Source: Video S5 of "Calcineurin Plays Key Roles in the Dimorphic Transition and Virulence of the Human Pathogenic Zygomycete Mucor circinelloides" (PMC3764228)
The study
Mucor circinelloides is a human pathogenic zygomycete that can grow as hyphae or as multi-budded yeast depending on conditions. The authors use calcineurin inhibitors and gene disruptions to test what calcineurin, a calcium/calmodulin-dependent phosphatase, does in its growth form and virulence. The genome encodes three catalytic A subunits (CnaA, CnaB, CnaC) and one regulatory B subunit.

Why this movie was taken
It follows strain MSL9 (cnaAΔ1), in which the gene for catalytic subunit CnaA is replaced by the pyrG marker; cnaB and cnaC remain intact. Spores were placed on YPD agar, with no drug mentioned, and filmed by time lapse; a companion movie shows wild type. Single greyscale panel, no fluorescent marker described. One image was taken every 30 s and played at 30 frames per second (900×). No clock or scale bar is visible in the two frames checked; the time of the first frame after inoculation is not stated.

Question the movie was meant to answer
How do spores lacking CnaA germinate and grow over time on agar, and how does the shape and direction of their growth compare with wild type?

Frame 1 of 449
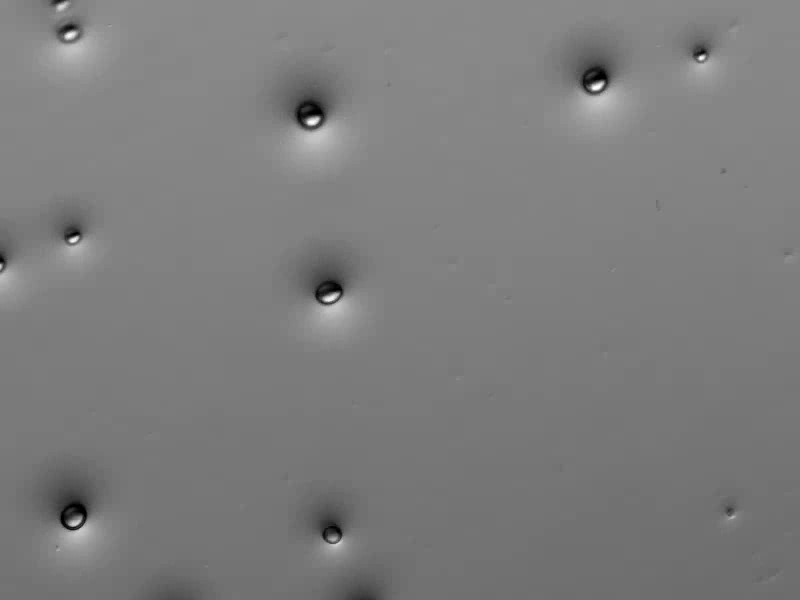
The system is a scatter of *Mucor circinelloides* sporangiospores on nutrient agar, each a walled cell able to found a colony. In Mucor generally, a spore takes up water and nutrients and swells evenly while wall synthesis is spread over its whole surface. It then breaks symmetry: actin and secretory vesicles focus on one site, and turgor drives out a germ tube that lengthens at its tip into a coenocytic hypha. Air and rich medium usually favour hyphae, whereas low oxygen with high CO2 favours budding yeast.

Calcineurin is activated when calcium-bound calmodulin engages its catalytic A and regulatory B subunits, and it dephosphorylates proteins that control growth. These spores lack CnaA but keep CnaB and CnaC, so the movie tests whether the remaining catalytic subunits can support polarity, tip extension and directional growth.

For now the spores are still unpolarised: they are round to oval, and none in clear view has a germ tube or bud. They may be dormant or already swelling evenly; one frame cannot separate these. Their sizes differ several-fold, which could reflect spores formed at different sizes, uneven swelling, or for the smallest bodies, debris. The shaded halos probably come from the liquid or agar surface curving around each spore, not from secreted material.

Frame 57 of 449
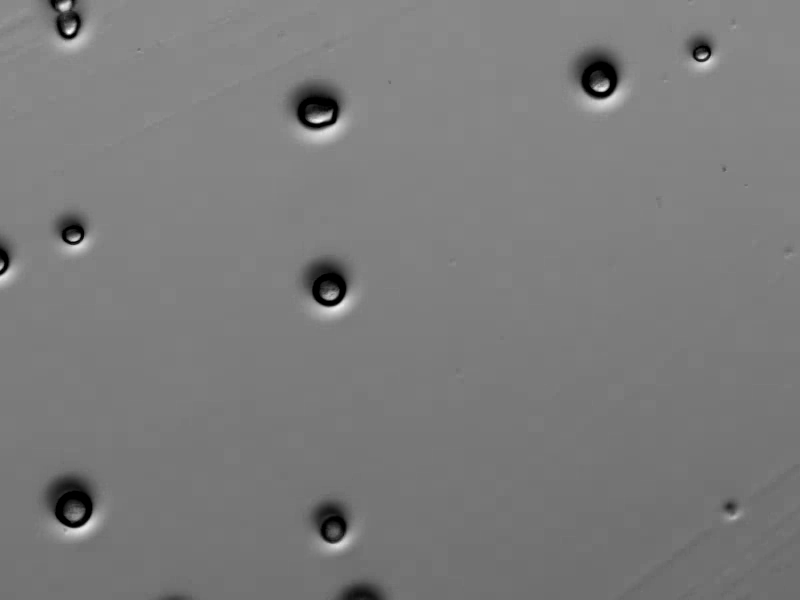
Over these 28 minutes the spores swell evenly, which settles the earlier question of dormancy: they are alive and germinating. The larger ones widen by roughly a third or a little more, so their volume more than doubles, although the shrinking liquid film makes their edges harder to compare. Water uptake probably drives this while new wall is added over the whole surface. The oval spore in the middle of the group becomes round, as expected if turgor expands a wall that yields on all sides. Smaller spores also enlarge, whereas the tiniest speck barely changes, so it could be debris or a spore that is slow to wake.

A spore touching a neighbour breaks symmetry first, lengthening away from the contact by about 20 minutes. One large spore follows in the last few minutes, growing a broad, blunt bulge from one side. Secretion has probably begun to focus at those sites. CnaA is therefore not needed for swelling or the first outgrowth, but the bulges are too short to call germ tubes or buds.

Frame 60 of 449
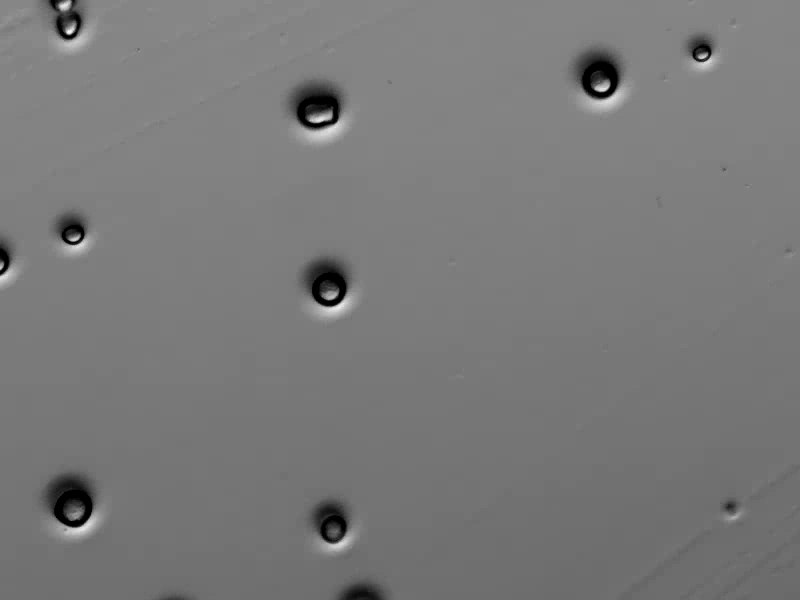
Little changes in these 90 seconds, so the note concerns one cell. In the large spore that has broken symmetry, the bulge fills out rather than lengthens: its shoulders become squarer and its front flatter, while its leading edge advances barely, if at all. This suggests that the new wall is still yielding across a broad patch. A germ tube would need secretion and wall loosening to be concentrated at a narrow apex, with stiffer wall behind it, and that has probably not been set up yet. Such a blunt start could precede either a hypha or a wide bud, and it cannot be blamed on losing CnaA without the wild type at the same stage.

The other isolated spores stay round or oval with no measurable growth, as expected if swelling takes tens of minutes; at most, one large spore far from the bulging cell flattens faintly on one side. Their lack of clear outgrowth also shows that the population is not polarising in step.

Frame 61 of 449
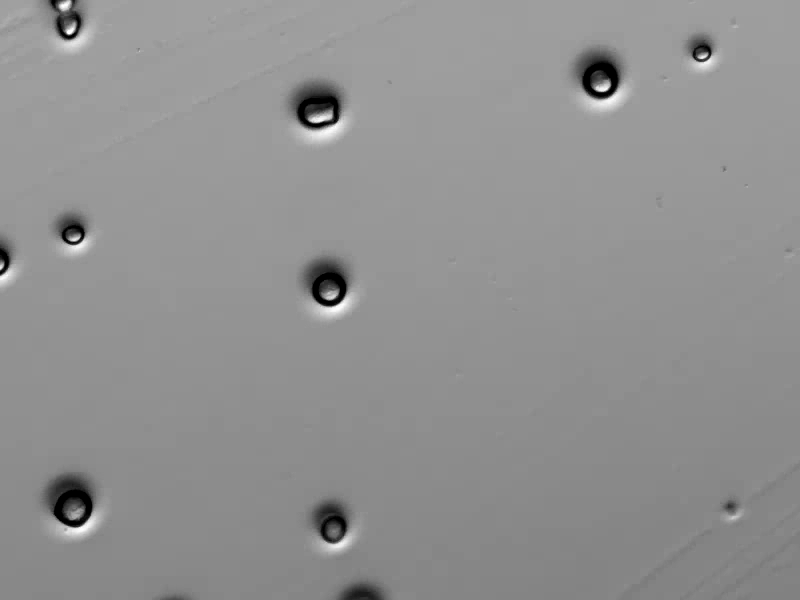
A second large spore, the one farthest from the already bulging cell, is probably breaking symmetry. Its wall now makes a low corner on one side, where 30 seconds earlier the outline was only faintly angular, while the rest stays round.

A local change without overall widening suggests that the wall is yielding at one patch, perhaps where secretion has begun to focus, and that turgor is pushing it out. The corner is small and the field brightened between frames, so later growth at the same site must confirm it. If it holds, spores lacking CnaA can repeatedly select a growth site, at different times in different cells.

The first bulge keeps its square shoulders and flat front without measurable advance, so neither cell has yet shown whether it will form a hypha or a bud.

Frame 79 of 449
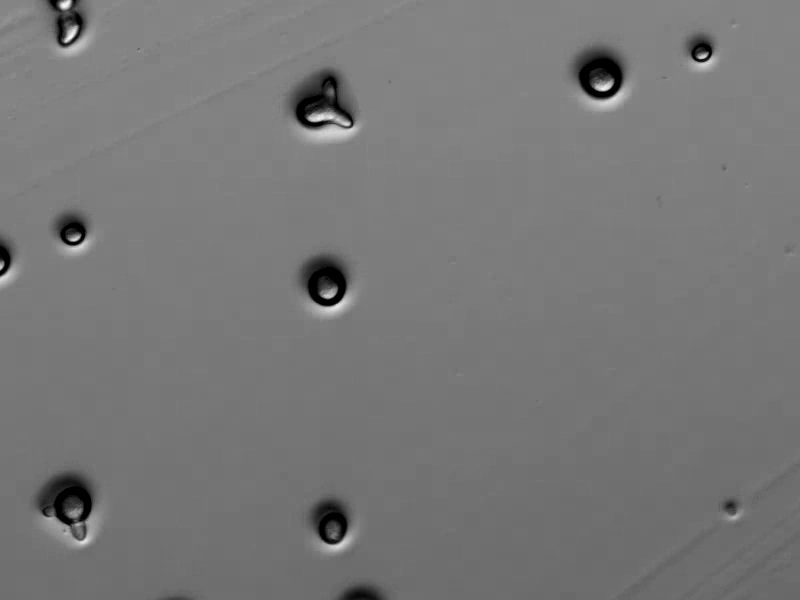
Spores lacking CnaA now make narrow growing tips, and two of them make more than one. In the first bulging spore, growth leaves the flat front and concentrates at its two shoulders, which sharpen within about 3 minutes and lengthen into diverging tubes, each about half a spore diameter long by 9 minutes. The wall between them becomes a notch, so secretion and wall loosening have probably split into two competing sites. The square shoulders I read as one broad yielding patch were probably these sites forming.

The second spore confirms its break in symmetry: its flattened side sharpens at both ends, and about 3 minutes in both open almost together, one becoming a tube while the other lags as a short, rounded outgrowth. The longer tubes have no bud-like neck, favouring germ tubes over yeast buds, so CnaB or CnaC may suffice here, or this step may not need calcineurin. Multiple germ tubes also occur in wild-type Mucor.

The spore touching its neighbour lengthens as a broad, slightly bent process, while the round large spores keep swelling without polarising.

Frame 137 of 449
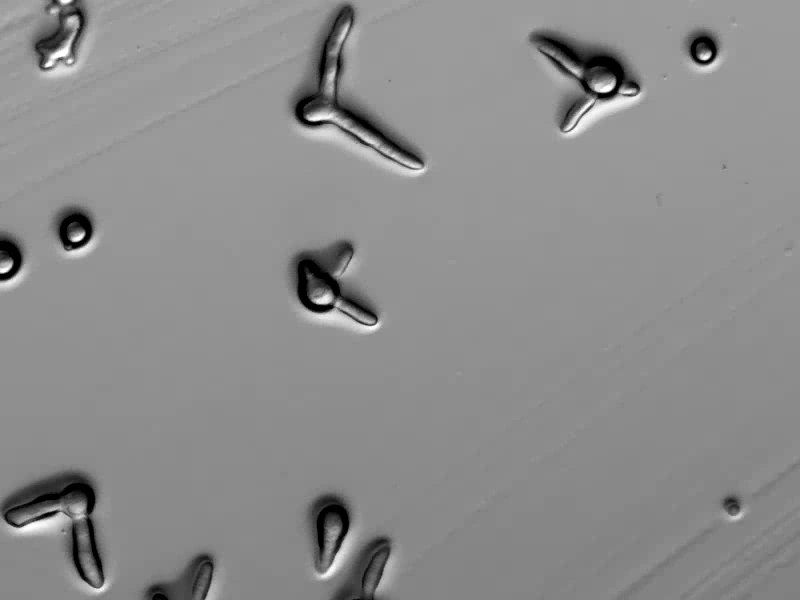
The germlings are now in polarised hyphal growth, and spores keep opening new growth sites while older tips extend. In the first germling both tubes lengthen by almost two large-spore diameters in 29 minutes, and the longer one roughly doubles its pace. More cytoplasm and secretory vesicles probably supply each apex as the cell grows. Both tips keep advancing, so my earlier idea of "competing" sites needs weakening: neither visibly suppresses the other.

The late round spores now polarise too. The one nearest the isolated small spore makes two tubes within about 10 minutes, then a third on the opposite side. The central spore makes one, then a second that is blurred, probably growing out of focus. The oval spore tapers into a single tube.

Some tubes are slightly narrowed where they leave the spore, but all lengthen as cylinders rather than rounding up as buds, so hyphal growth does not need CnaA. The germlings share no common direction. The contacting spore differs: its broad front splits into several lobes, perhaps because its apex is unstable.

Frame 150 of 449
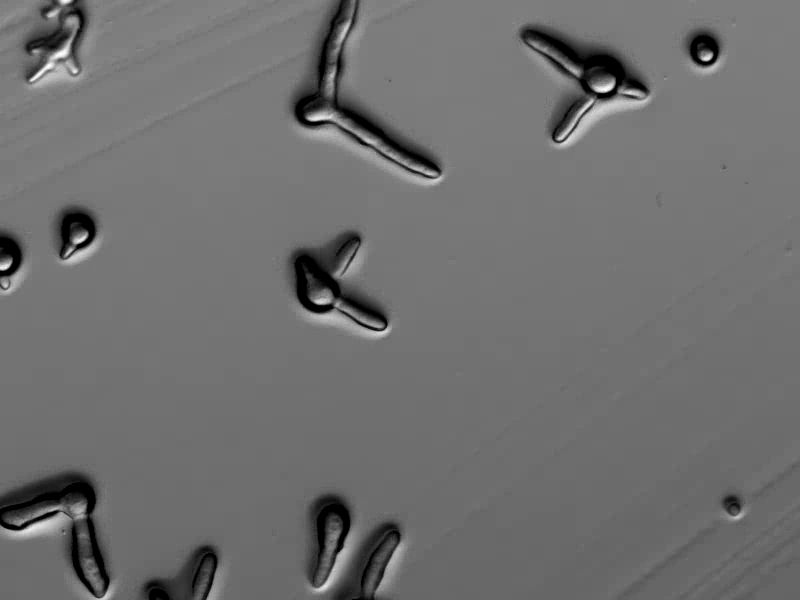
The mutant germlings are extending every tip they have, while the smaller spores now polarise as well. In 6.5 minutes the first germling's older tube gains about half a large-spore diameter, and its partner grows out of view. The three younger tubes on the spore beside the isolated small one each gain roughly a quarter to a third, at similar rates. That fits secretory supply shared among the apices, with pace rising as a germling matures, though vesicles are not visible here.

Two neighbouring spores that began small each push out one narrow tip: one lengthens an existing nub, the other starts about 4 minutes in. The wholly visible one had first swelled to about twice its starting width, close to the size at which the large spores polarised. Late polarisation therefore probably reflects slower arrival at a sufficient size, as reported for small and large wild-type sporangiospores (PMC3116813). The isolated small spore remains round.

The contacting spore's lobes sharpen into several narrow tips, so they were probably incipient growth sites, as the square shoulders were, rather than signs of an unstable apex. The central spore also draws out a third, tapering side. CnaA is therefore dispensable for sustained tip extension over this period.

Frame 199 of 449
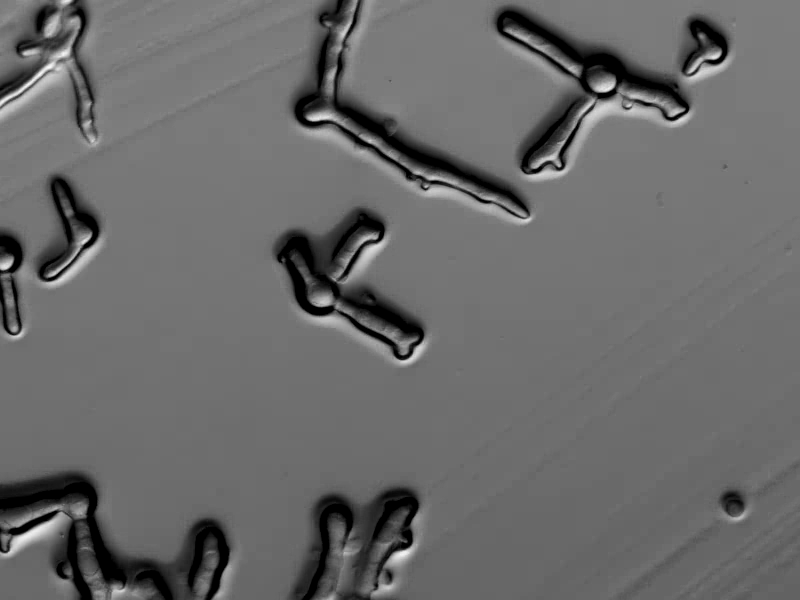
The mutant germlings are now branching, and several younger tubes cannot keep a single rounded apex. On the central spore and the spore with three tubes, tubes thicken as they lengthen, then from a little past halfway through these 24.5 minutes some tips flatten and split into paired lobes. Secretion has probably spread across the apex and settled at two sites, so turgor pushes out two small fronts. One tube of the three-tube spore keeps a single rounded tip.

The first germling's older tube instead keeps a tapered tip and advances over two large-spore diameters. Small knobs emerge well behind that tip, probably young lateral branches.

CnaA is thus dispensable for extension and branching, but may stabilise apices. In the companion wild-type movie, primary germ tubes of similar relative length keep single rounded or tapered tips, which fits that idea, though it is one movie of each strain. I dismissed unstable apices too readily.

The isolated small spore grows two short processes, and another small spore adds a second tube. The tiniest round body swells, so it is probably a slow spore, not debris.

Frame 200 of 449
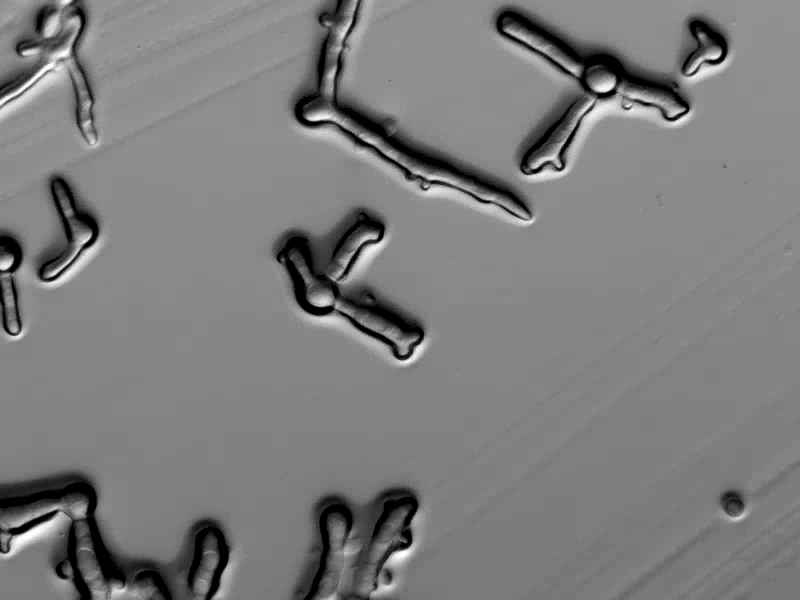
The first germling's older tube is still actively extending at its tapered tip, which moves forward by a little under a tenth of a large-spore diameter in these 30 seconds. The spore body and the knobs behind the tip stay put, so this is growth confined to the apex, with the wall behind it probably already stiff. The step is longer than this tube's average pace over the previous interval, which would fit continued acceleration, but one frame pair cannot establish that.

The split and flattened tips of the central spore and the three-tube spore show no measurable advance. They need not have stopped: secretion shared between two fronts would probably move each one too slowly to resolve in 30 seconds. The contrast suggests that a narrow apex turns wall growth into length more efficiently, and that this germling has so far kept one without CnaA.

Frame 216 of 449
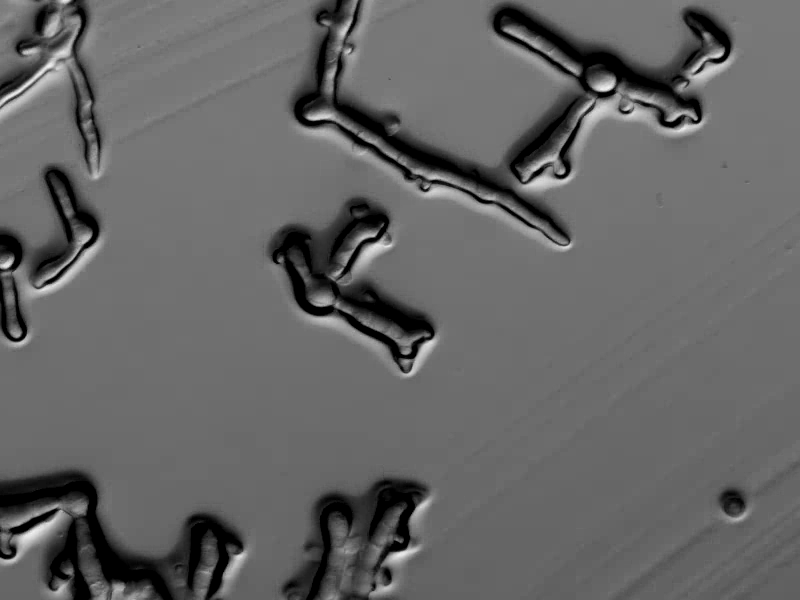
The mutant germlings now differ clearly in how they use new wall: a few tapered apices extend quickly, while broad ones keep subdividing. The first germling's older tube gains just over one large-spore diameter in 8 minutes, about 1.4 times its earlier average pace, which supports the acceleration suspected last time. The knobs behind its tip barely lengthen, so they are not yet established branches.

On the central spore, the forked tube's two lobes advance about a quarter to half a diameter, and the lower narrows into a pointed tip, so a split can restore a focused apex. Another of its tubes enlarges one knob and starts a second. On the three-tube spore, one fork's lobes diverge and a flattened tip becomes notched.

That spore's unsplit, rounded tube scarcely advances, however, and the small spores' narrow tubes are also slow. My efficiency argument was therefore too simple: germling maturity and secretory supply probably matter alongside apex shape. Without CnaA, focused growth persists, but unevenly among tips.

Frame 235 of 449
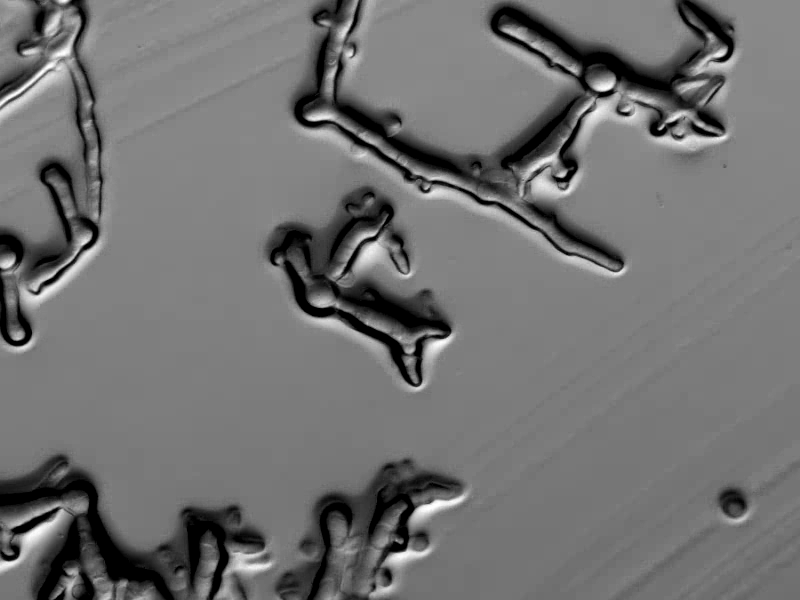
Several broad apices without CnaA now resolve into narrower, faster-growing tips, so subdividing looks less like a dead end than I implied last time. On the central spore, one knob at a tube's end draws out into a tapered branch about one large-spore diameter long, while the forked tube's two lobes each gain a third to half a diameter and sharpen. On the three-tube spore, the notched tip sprouts a thin peg from one corner, and other lobes become pointed. Secretion has probably refocused at these corners. The rounded, unsplit tube still barely lengthens.

The first germling's older tube gains about one and a half diameters in 9.5 minutes, only slightly faster than before, with little growth from its side knobs.

Neighbours now meet: the thin peg reaches this hypha's flank, and a narrow hypha runs into a small germling. Neither shows an obvious turn beforehand, so chance contact is likeliest, and fusion cannot be judged here. The tiniest spore is still round but keeps swelling.

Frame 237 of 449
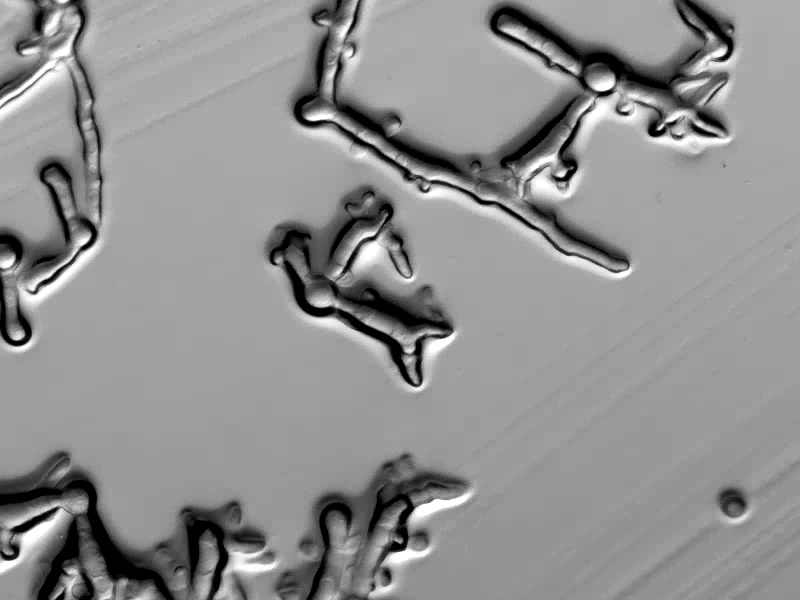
Growth over this minute is confined to the focused apices of the mutant, while older walls and side knobs stay put. The first germling's older tube moves its tip forward by about a seventh of a large-spore diameter, in line with its recent pace. A tapered hypha leaving the crowded group advances at close to that pace, so fast extension is no longer special to one germling.

The central spore's narrow branch and the three-tube spore's pointed lobe also gain a little, whereas the latter's wide, rounded tube shows no measurable advance. This is what would be expected if vesicle delivery and wall loosening are concentrated at the narrow tips, although the interval is too short to rank the slower ones.

The older tube keeps extending after the neighbour's peg touched its flank, so this contact well behind the apex does not stall it. The peg itself shows no growth, and fusion remains unresolved.

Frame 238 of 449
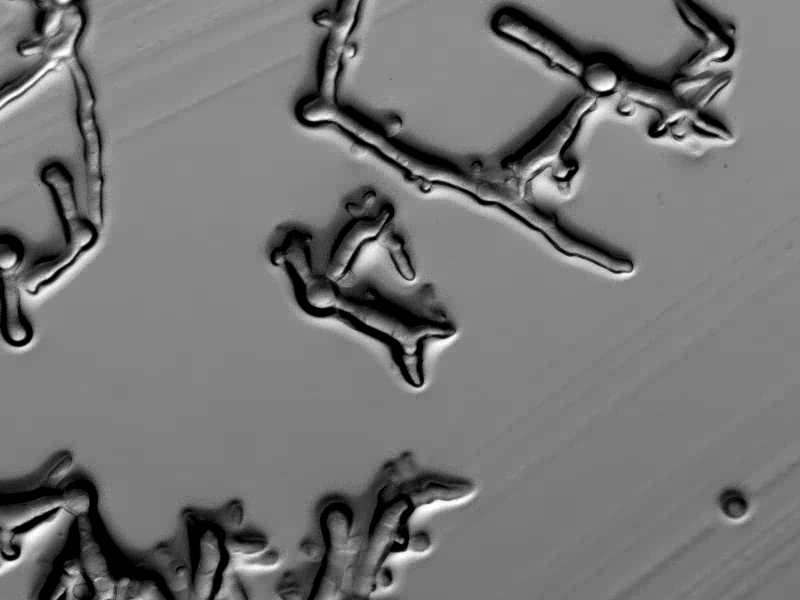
The mutant germlings keep adding wall mainly at focused apices, and nothing changes course in these 30 seconds. The first germling's older tube moves its tip forward by about a tenth of a large-spore diameter, matching its recent pace, while its spore body and side knobs stay put. The tapered hypha leaving the crowded group advances by a similar amount, so vesicle delivery to both tips is probably steady. The pointed lobes on the central and three-tube spores gain at most a little, close to what can be resolved. The wide, rounded tube and the peg touching the older tube show no measurable growth.

Where the narrow hypha meets the small germling, its end seems to bow slightly outward and the germling may shift with it. If this continues, the blocked hypha is probably still extending and pushing against its neighbour; one step is too small to establish that, or fusion.

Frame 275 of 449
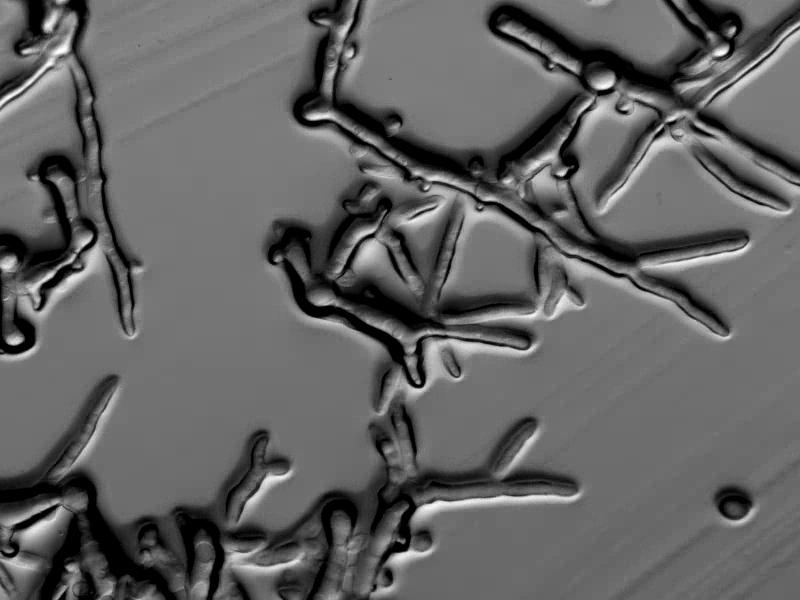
The mutant colony has moved from lengthening single tips to multiplying them. Within 3 minutes, the first germling's fast, tapered tip splits in two, so splitting is not confined to broad tips. Both daughters then extend steadily to about three large-spore diameters, each at or slightly above the parent's pace. Total extension therefore at least doubles, suggesting that a larger cytoplasm is supplying more secretion rather than dividing a fixed amount. The hypha leaving the crowded group branches differently, opening a side bud just behind its advancing apex.

The clustered lobes on the three-tube and central spores draw out into long, radiating hyphae, confirming that they were growth sites. The rounded tube and the germling's older side knobs stay nearly static.

The narrow hypha meeting the small germling slides past and keeps extending without clearly displacing it or slowing, weakening the pushing idea and favouring chance crossing. Blurred tips appear beside the first germling's hypha, either branches or a neighbour crossing beneath. CnaA is dispensable for fast extension and repeated branching. A fast primary tip dividing in two was not evident in the companion wild-type movie, but one movie of each cannot show that losing CnaA causes it.

